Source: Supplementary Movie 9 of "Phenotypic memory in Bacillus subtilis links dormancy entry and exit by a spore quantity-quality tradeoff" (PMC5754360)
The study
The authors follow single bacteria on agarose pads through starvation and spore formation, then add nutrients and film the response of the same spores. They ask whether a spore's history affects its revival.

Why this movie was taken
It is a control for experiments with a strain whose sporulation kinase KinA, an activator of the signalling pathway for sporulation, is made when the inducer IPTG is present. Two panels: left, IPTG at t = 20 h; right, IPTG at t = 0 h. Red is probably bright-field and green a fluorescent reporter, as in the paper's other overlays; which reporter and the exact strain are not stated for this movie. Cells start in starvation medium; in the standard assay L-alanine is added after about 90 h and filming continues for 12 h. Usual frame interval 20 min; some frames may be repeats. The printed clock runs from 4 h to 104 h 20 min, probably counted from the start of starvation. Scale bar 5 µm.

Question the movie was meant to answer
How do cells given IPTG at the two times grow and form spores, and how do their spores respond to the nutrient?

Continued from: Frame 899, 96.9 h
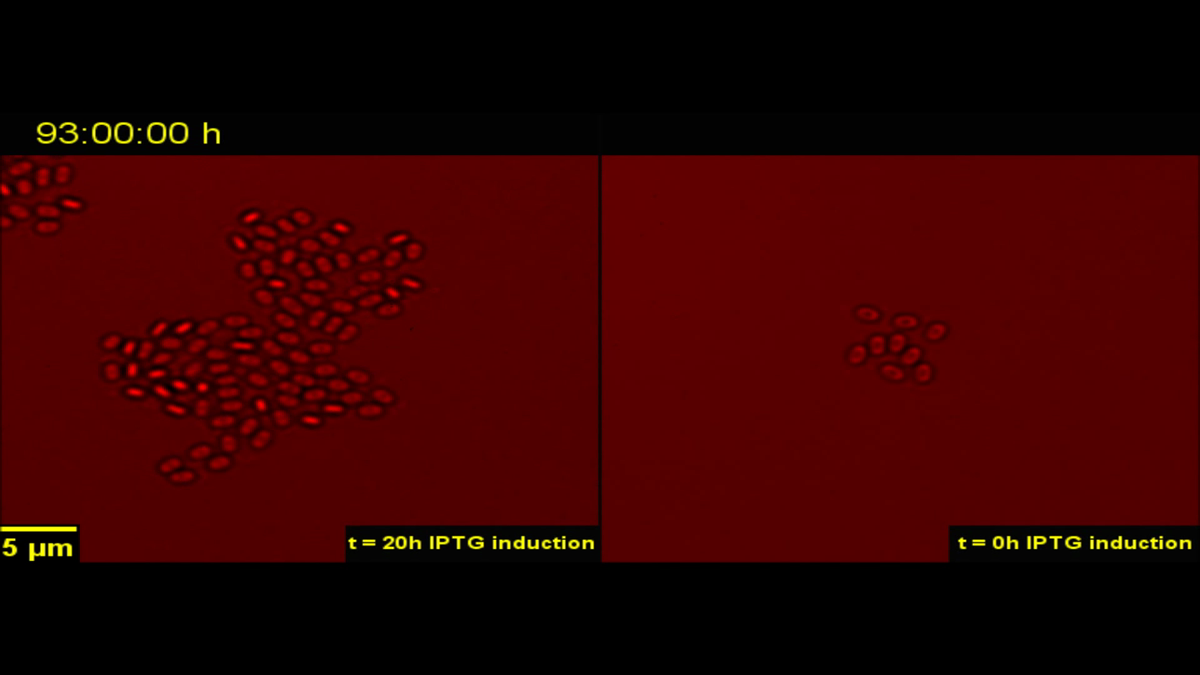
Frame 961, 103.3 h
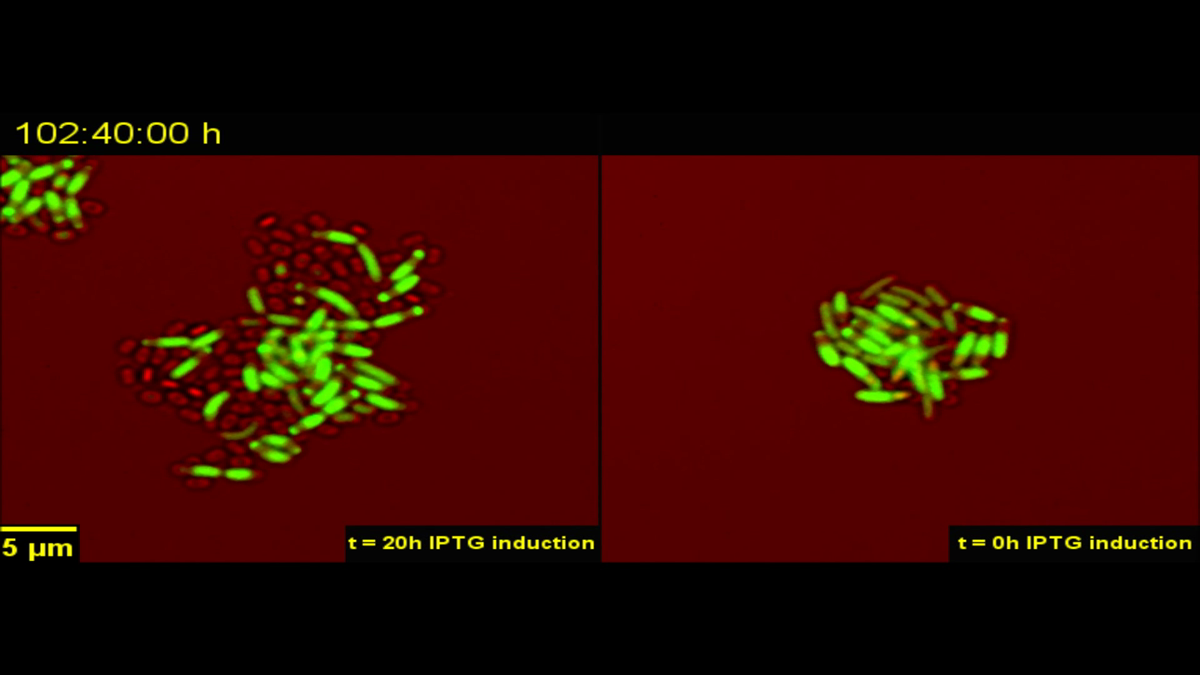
The revived spores move from germination to outgrowth, far more completely in the early-IPTG group. By 95:00 only about eight late-IPTG spores clearly remain refractile, so GerA signalling works in nearly all. Reporter appears from 95:40 in both groups, before most elongation, so protein synthesis has restarted. By 97:20 six of nine early spores have slipped out of their coats, leaving open shells, and the last follows by 100:00, when there are about twenty rods; by 102:40 they form a packed microcolony.

Of about ninety late-IPTG spores only about two dozen elongate by 100:00. They lie where circles were placed, among reporter-rich first-wave spores, and essentially none comes from the later wave. Most others stay as dim ovals, germinated but stalled, probably for lack of inherited fuel or enzymes such as alanine dehydrogenase. Other work likewise found that almost all spores germinate in L-alanine but far fewer grow out (PMC7784978). One lower cell bends double at 99:20, perhaps with its ends held in the coat, and becomes two parallel rods.

Reporter brightens sharply after about 100:40. In some early-IPTG rods a bright polar cap is then set off by a dim segment, and by 102:00 one or two such segments are refractile, so these cells are probably already sporulating again.

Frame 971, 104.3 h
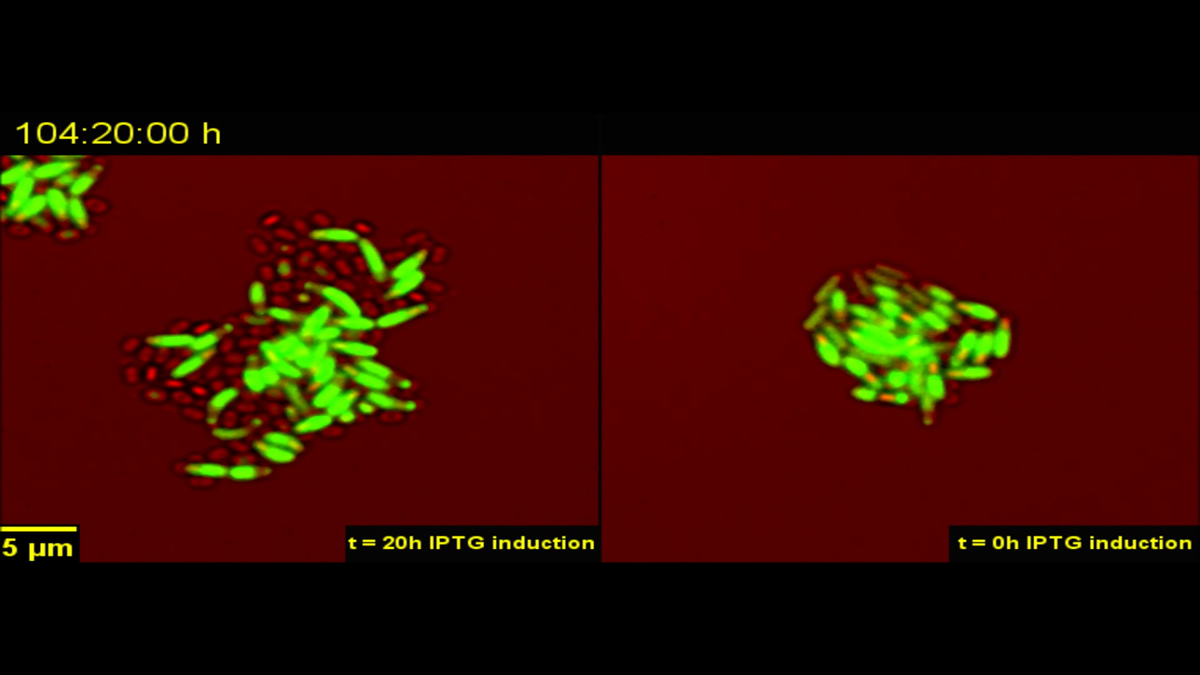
The revived cells are slowing and sporulating again, the early-IPTG group first. Its refractile bodies, seen in one or two rods at 102:00, rise steadily to at least ten by 104:20; each lies near one end of a rod, like first-round forespores. Other early rods still lengthen, and the microcolony spreads by nearly a fifth after 102:40, so growth has not ended there.

In the late-IPTG group, many rods from 102:40 carry a small reporter-filled cap at one pole, separated from a brighter lobe by a dimmer segment. The segment is probably an engulfed forespore and the two bright parts mother-cell cytoplasm. In several sister pairs the dim segments lie at the outer poles, in mirror image. From 104:00 some segments, including those in the upper-right pair, gain bright-field signal; a focus shift then contributes here, since stalled ovals brighten too.

The reporter keeps rising and saturates, which may reflect response to L-alanine as well as sporulation. L-alanine probably supports only brief growth, and any remaining IPTG would favour renewed Spo0A activation. Most late-IPTG germinated ovals remain stalled and a few spores stay refractile. Revival is complete in the early group, partial in the late one, though one small lineage per condition cannot isolate induction timing from spore age or inheritance.

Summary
Starving *B. subtilis* cells activate Spo0A through sporulation kinases, here including inducible KinA. A committed mother cell builds a dormant spore and then lyses. The late-IPTG founder first doubled about every 70 min, the early-IPTG founder about every 115 min, giving a large microcolony and only nine cells. Refractile forespores appeared in the early group from 09:40, and in all nine cells by 14:40; mother cells lysed one by one from 14:40 to 24:00. In the late group they appeared from 11:40, reached about fifty by 20:00, and their reporter-filled mother cells were gone by 32:40. Pale, reporter-poor rods that had kept growing then formed a second wave, refractile from about 23:00 and complete near 31:00, for about ninety spores. All stayed dormant until the up-shift after 91:20, presumably L-alanine. By 93:00 most had lost refractility, by 95:00 nearly all. All nine early spores grew out, six by 97:20 and the last by 100:00; only about two dozen late ones did. Revived rods were probably sporulating again from about 101 h, with refractile bodies in the early group from 102:00.

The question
The movie answers partly. It clearly shows growth, sporulation and revival in both lineages (clock 4:20, 9:40, 15:00, 20:20, 27:40, 91:20, 100:00, 104:20). Early IPTG went with slower growth, sporulation about two hours earlier, and few spores that all revived. Late IPTG went with many more spores: nearly all germinated, but only about a quarter grew out. This matches other work in which induced KinA trades spore number for better outgrowth in L-alanine (PMC7784978). It does not prove that induction timing caused the difference. Over half of the late-group spores were already refractile at IPTG addition, so IPTG could have affected mainly the pale rods, and no uninduced group shows whether they needed it. One small lineage per condition also leaves founder differences, spore age and crowding confounded.

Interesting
First, pale rods lost reporter from about 13:20 but stayed whole, kept growing and later sporulated, giving nearly two-fifths of the late spores. Growth probably diluted a reporter they had stopped making. I am confident they survived, less so that IPTG drove them, since late reporter-poor sporulation also occurs in another movie of the study with no IPTG step shown. Following single cells with and without IPTG, with a Spo0A-activity reporter, would test it.

Second, germination and outgrowth came apart. Outgrowers came from reporter-rich first-wave spores; later, reporter-poor spores germinated but essentially never elongated. GerA works in both, but inherited alanine dehydrogenase may limit outgrowth, as other work suggests (PMC7784978). The reporter may itself report that enzyme, which I am only guessing. I am confident of the stall, less so of its cause, since crowded spores may compete for nutrient. Isolated spores, measured alanine dehydrogenase and richer medium would separate these.

Third, revived rods developed a dim segment beside a polar reporter cap, and in the early group at least ten refractile bodies accumulated from 102:00 to 104:20. This is probably rapid re-sporulation, perhaps because L-alanine supports only brief growth while IPTG remains. I am fairly sure for the early group and less so for the late one, where focus shifts; a forespore-specific σF reporter and longer filming would decide.

